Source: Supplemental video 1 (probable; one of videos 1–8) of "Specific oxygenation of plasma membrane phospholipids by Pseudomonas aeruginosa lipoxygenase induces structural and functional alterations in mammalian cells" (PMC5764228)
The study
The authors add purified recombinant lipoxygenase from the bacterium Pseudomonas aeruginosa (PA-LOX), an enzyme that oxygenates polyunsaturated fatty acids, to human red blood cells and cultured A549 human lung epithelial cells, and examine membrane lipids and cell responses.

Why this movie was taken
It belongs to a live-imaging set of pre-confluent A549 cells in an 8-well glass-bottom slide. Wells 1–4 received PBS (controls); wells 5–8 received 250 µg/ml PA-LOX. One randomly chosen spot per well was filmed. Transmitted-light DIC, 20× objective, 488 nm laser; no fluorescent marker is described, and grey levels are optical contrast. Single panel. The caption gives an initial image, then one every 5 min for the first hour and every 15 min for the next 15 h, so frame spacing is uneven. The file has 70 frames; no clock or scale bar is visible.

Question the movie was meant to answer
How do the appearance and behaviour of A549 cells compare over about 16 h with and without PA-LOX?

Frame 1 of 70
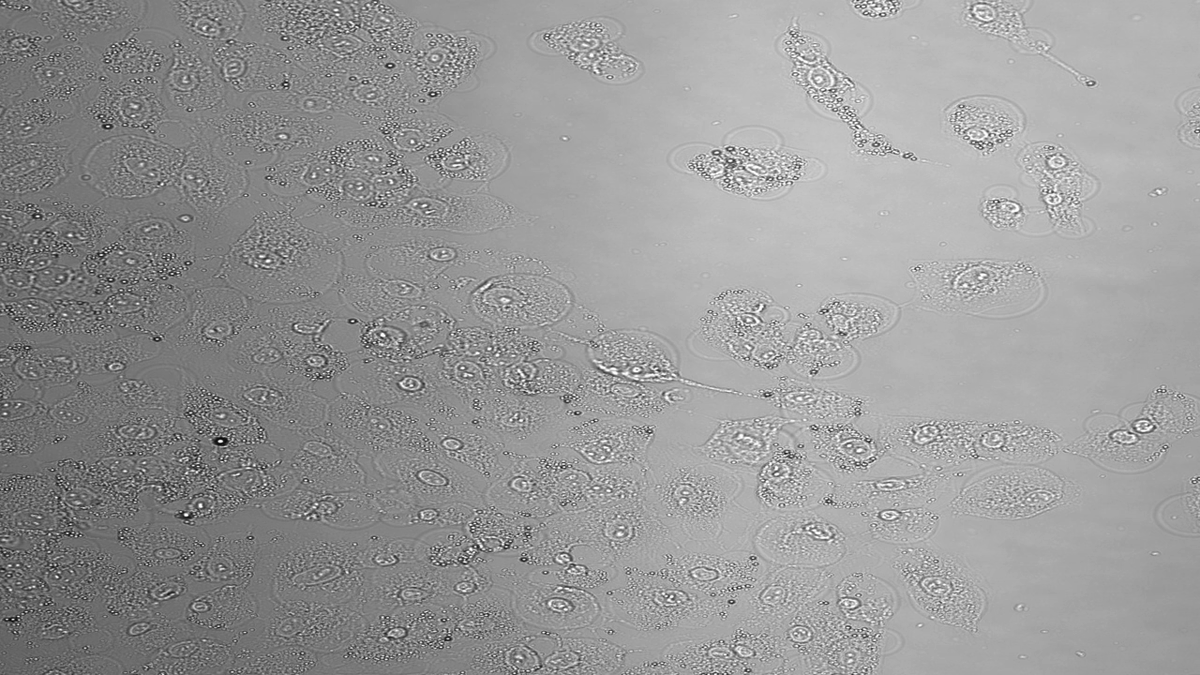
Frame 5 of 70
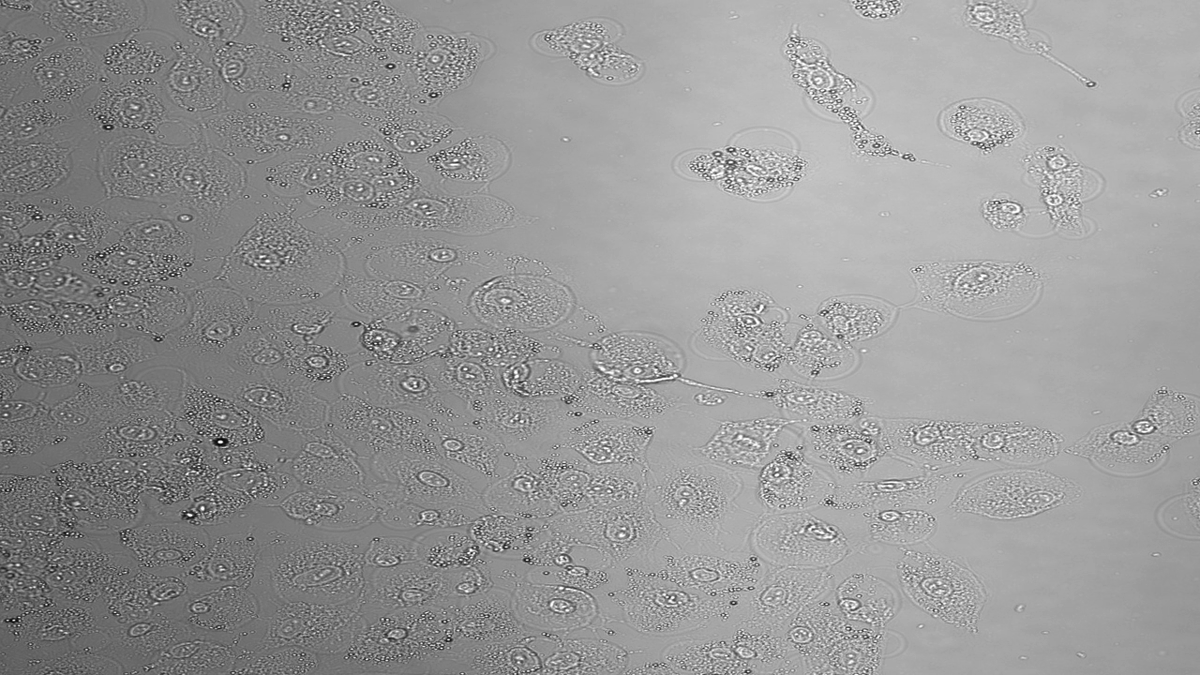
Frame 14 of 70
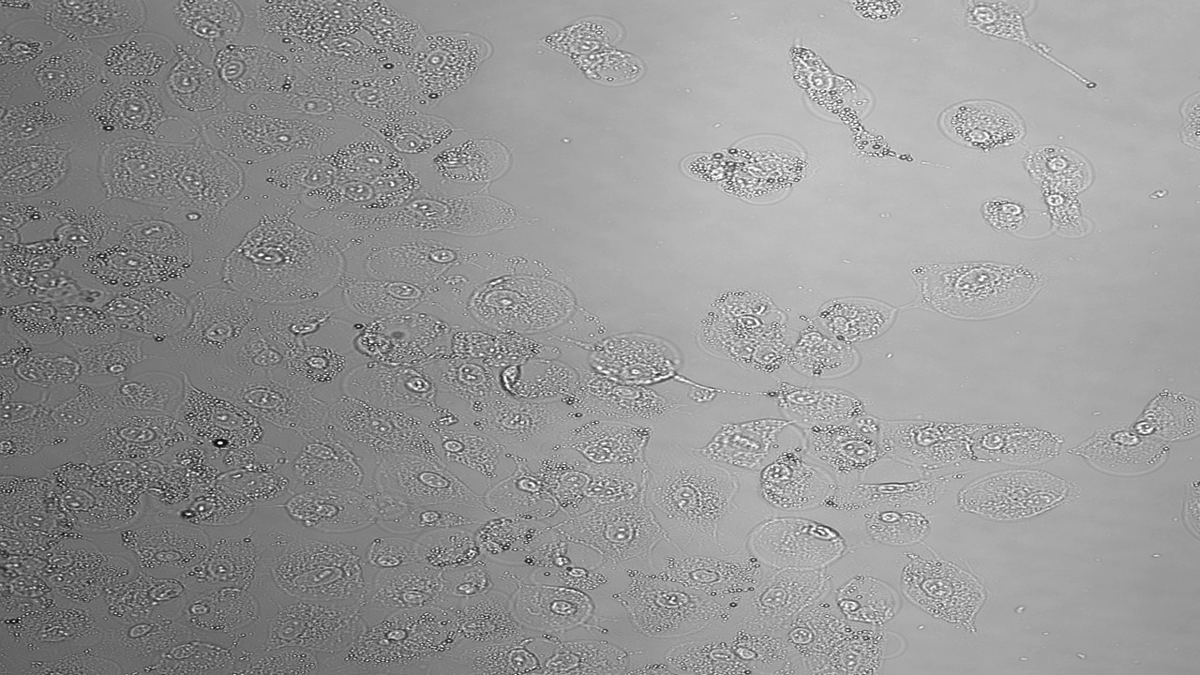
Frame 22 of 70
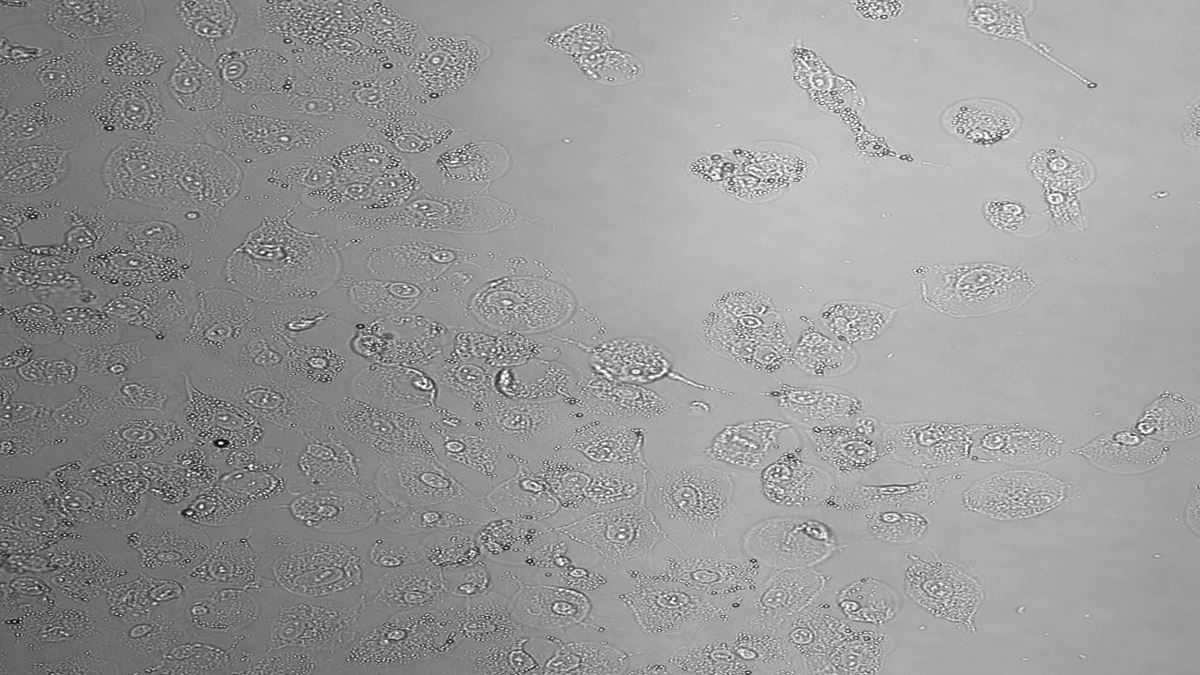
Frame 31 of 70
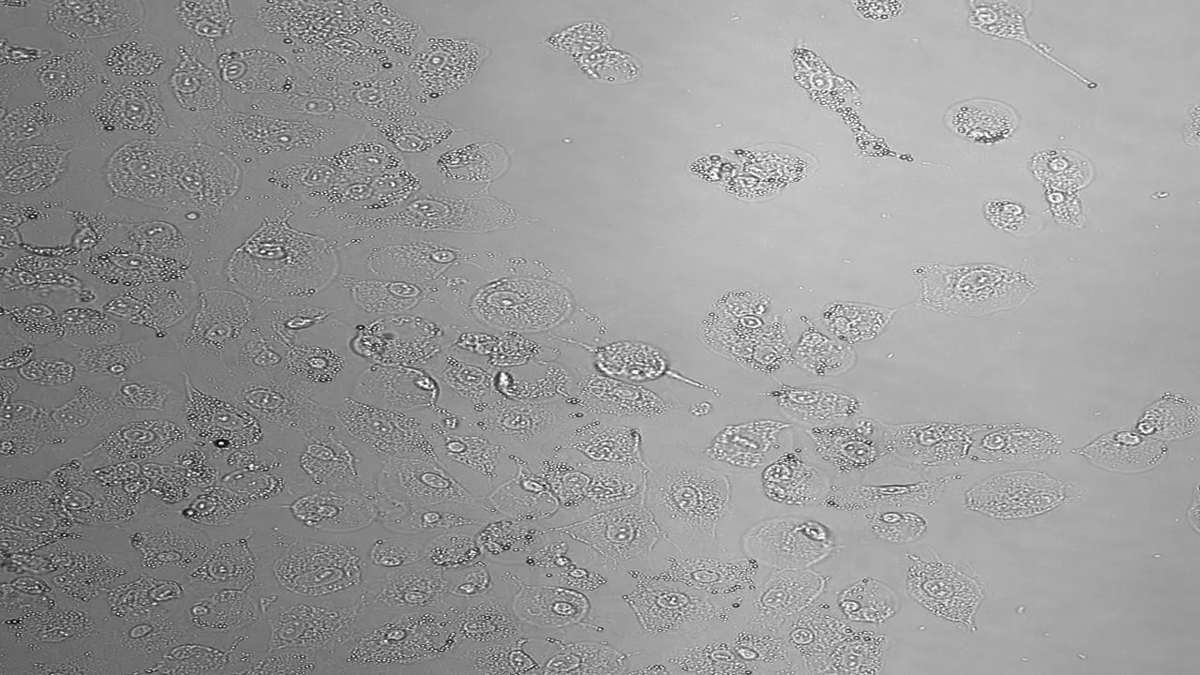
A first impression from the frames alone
A possible no-enzyme well goes from early edge changes to a fixation-like standstill, with cells still attached. Seen: smooth margins draw in during roughly the first 22 frames. After that nuclei, most granule clusters and outlines hold position to the end, with no division, little rounding and no mass detachment. Known: healthy A549 cells migrate, shuffle granules and divide over such a period. Inference: the cells look metabolically arrested or dead and passively held, as if partly fixed in place. Typical apoptosis (violent blebbing, fragmentation) and overt lysis are both largely missing. If this is a PBS well it is an abnormal baseline; if it is an enzyme well it differs from active wells in the set. Either way a shared-slide cause is unlikely.

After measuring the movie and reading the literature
One untreated control well already looked dead
In what is very probably one of four untreated control wells, the lung cells were already almost motionless and covered in balloon-like swellings in the first image and then slowly shrank in place without dividing, so the well looks dead from the start, although no viability dye was used to prove it.

What cannot be shown comes first: no viability dye was used, so death is inferred, and its cause is untested. One field was filmed, so nothing is claimed for the whole well by direct sight.

The stillness is real. Of 200 textured patches, 196 could be followed from frame 1 to 14 and 200 from frame 22 to 70, mostly within one pixel; in five other movies only 4-11 of 200 survived the later stretch. Image-to-image correlation is 0.91 already between frames 1 and 2, against 0.42-0.63 elsewhere. No division was detected here, while dividing pairs are plain in the other five.

The first reader's story needs changing. The culture does not slow to a standstill; it is nearly still at the start. The smooth margins are clear, rounded blebs, present on 9 of 9 cells or groups counted on open glass in frame 1. They deflate over about three hours while nuclei and granules stay put. Nor is the standstill complete: frame 1 resembles frame 70 poorly (correlation 0.21) because shrinkage never quite stops. Early change is the fastest, so some cells may still have been dying.

Swelling necrosis gives blebs of this kind. I think the cells were dead or irreversibly dying before filming. A living but arrested state is less likely, and fixation fits poorly because shrinkage continues.

Three lines suggest control well 1: the supplement's order, the match of mmc4 frame 13 to control panel Fig. 8A, and shared brightness fluctuations that weaken in strict file order, 0.64 to 0.20. Against certainty, no label is visible, the file is two frames shorter than the others, and the Results mention 6-well plates where Methods say one 8-well slide. If frame 1 is the pre-addition image, neither PBS nor enzyme is to blame.

A failed well is ordinary. The possible consequence is more interesting. The paper reports no lysis, and mitosis rising from 3.60 to 6.36 per spot; its 48 control counts fit all four wells being included. If this well gave zeros, the rise among the other three would be about 33%; p is about 0.08 with spots as samples, though still about 0.002 on the paper's own counting. This is arithmetic on published summaries, not a recount. Authors' per-well counts would settle it. mmc5 and mmc8 were not checked.

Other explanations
1. Enzyme-treated well killed by PA-LOX, about 3-4%. For: Table 2 reports 68.8% trypan-blue-positive adherent cells after PA-LOX. Against: file order, brightness order, stillness already between frames 1 and 2, and 3 of 3 opened enzyme-listed movies (mmc6, 7, 9) active.
2. Alive but metabolically arrested, about 8%. For: still attached, outlines kept, no disintegration. Against: blebs on 9 of 9 sampled objects, no granule transport, no recovery over the movie. Only a dye or recovery test would separate it fully.
3. Fixation-like chemical event, about 5%. For: stillness. Against: blebs and bodies keep shrinking; no fixative in the Methods passages read.
4. Laser damage, below 3%: five other wells under the same schedule stay active; stillness precedes the exposures.
5. Evaporation or edge-well effect during filming as the trigger, below 5%: state present at frame 1; may add to later shrinkage. Osmolarity not measured.
6. Frozen or duplicated frames, below 1%.
7. Different texture and crowding in this field making correlation look high: contributes to absolute values, but cannot explain 200 of 200 against 4-11 of 200 tracked patches.

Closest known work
Nearest for the movie: PMC5764228 (passages opened): same data; says cells look healthy and reports an 85% mitosis rise; does not mention this well.
Nearest for the cell state: PMC3513597 (passages opened): review of accidental necrosis, in which energy loss detaches membrane from cytoskeleton and gives blebs, then rupture. Same bleb appearance; cause and energy state unknown here.
PMC11011848 (passages opened): review that cites the source paper; no comment on this well in the passages read.
Abstracts only, not opened: PMC12384366 (label-free apoptosis and necrosis, HeLa), PMC8533984 (label-free live/necrotic/apoptotic classification including A549), PMC8024881 (edge effect in 96-well plates).
What is left as new: only that this published control movie shows a non-moving, blebbed culture, and what that may mean for the mitosis comparison. Not new biology.

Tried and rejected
Turning the rounding detector into mitosis counts per well: debris, fibrous floating matter and retracting edges are mixed in, so no per-well mitosis comparison is claimed. Matching Fig. 8B to mmc7 frames 40-47: no clear match, so enzyme labelling of mmc7 rests on file order and the brightness gradient only. Drift, focus, contrast loss and frozen frames rejected as causes. A sandbox folder 'other4' that I had not opened was seen and left unused because the five-movie allowance was spent. Viability, osmolarity and pH cannot be tested from the file.

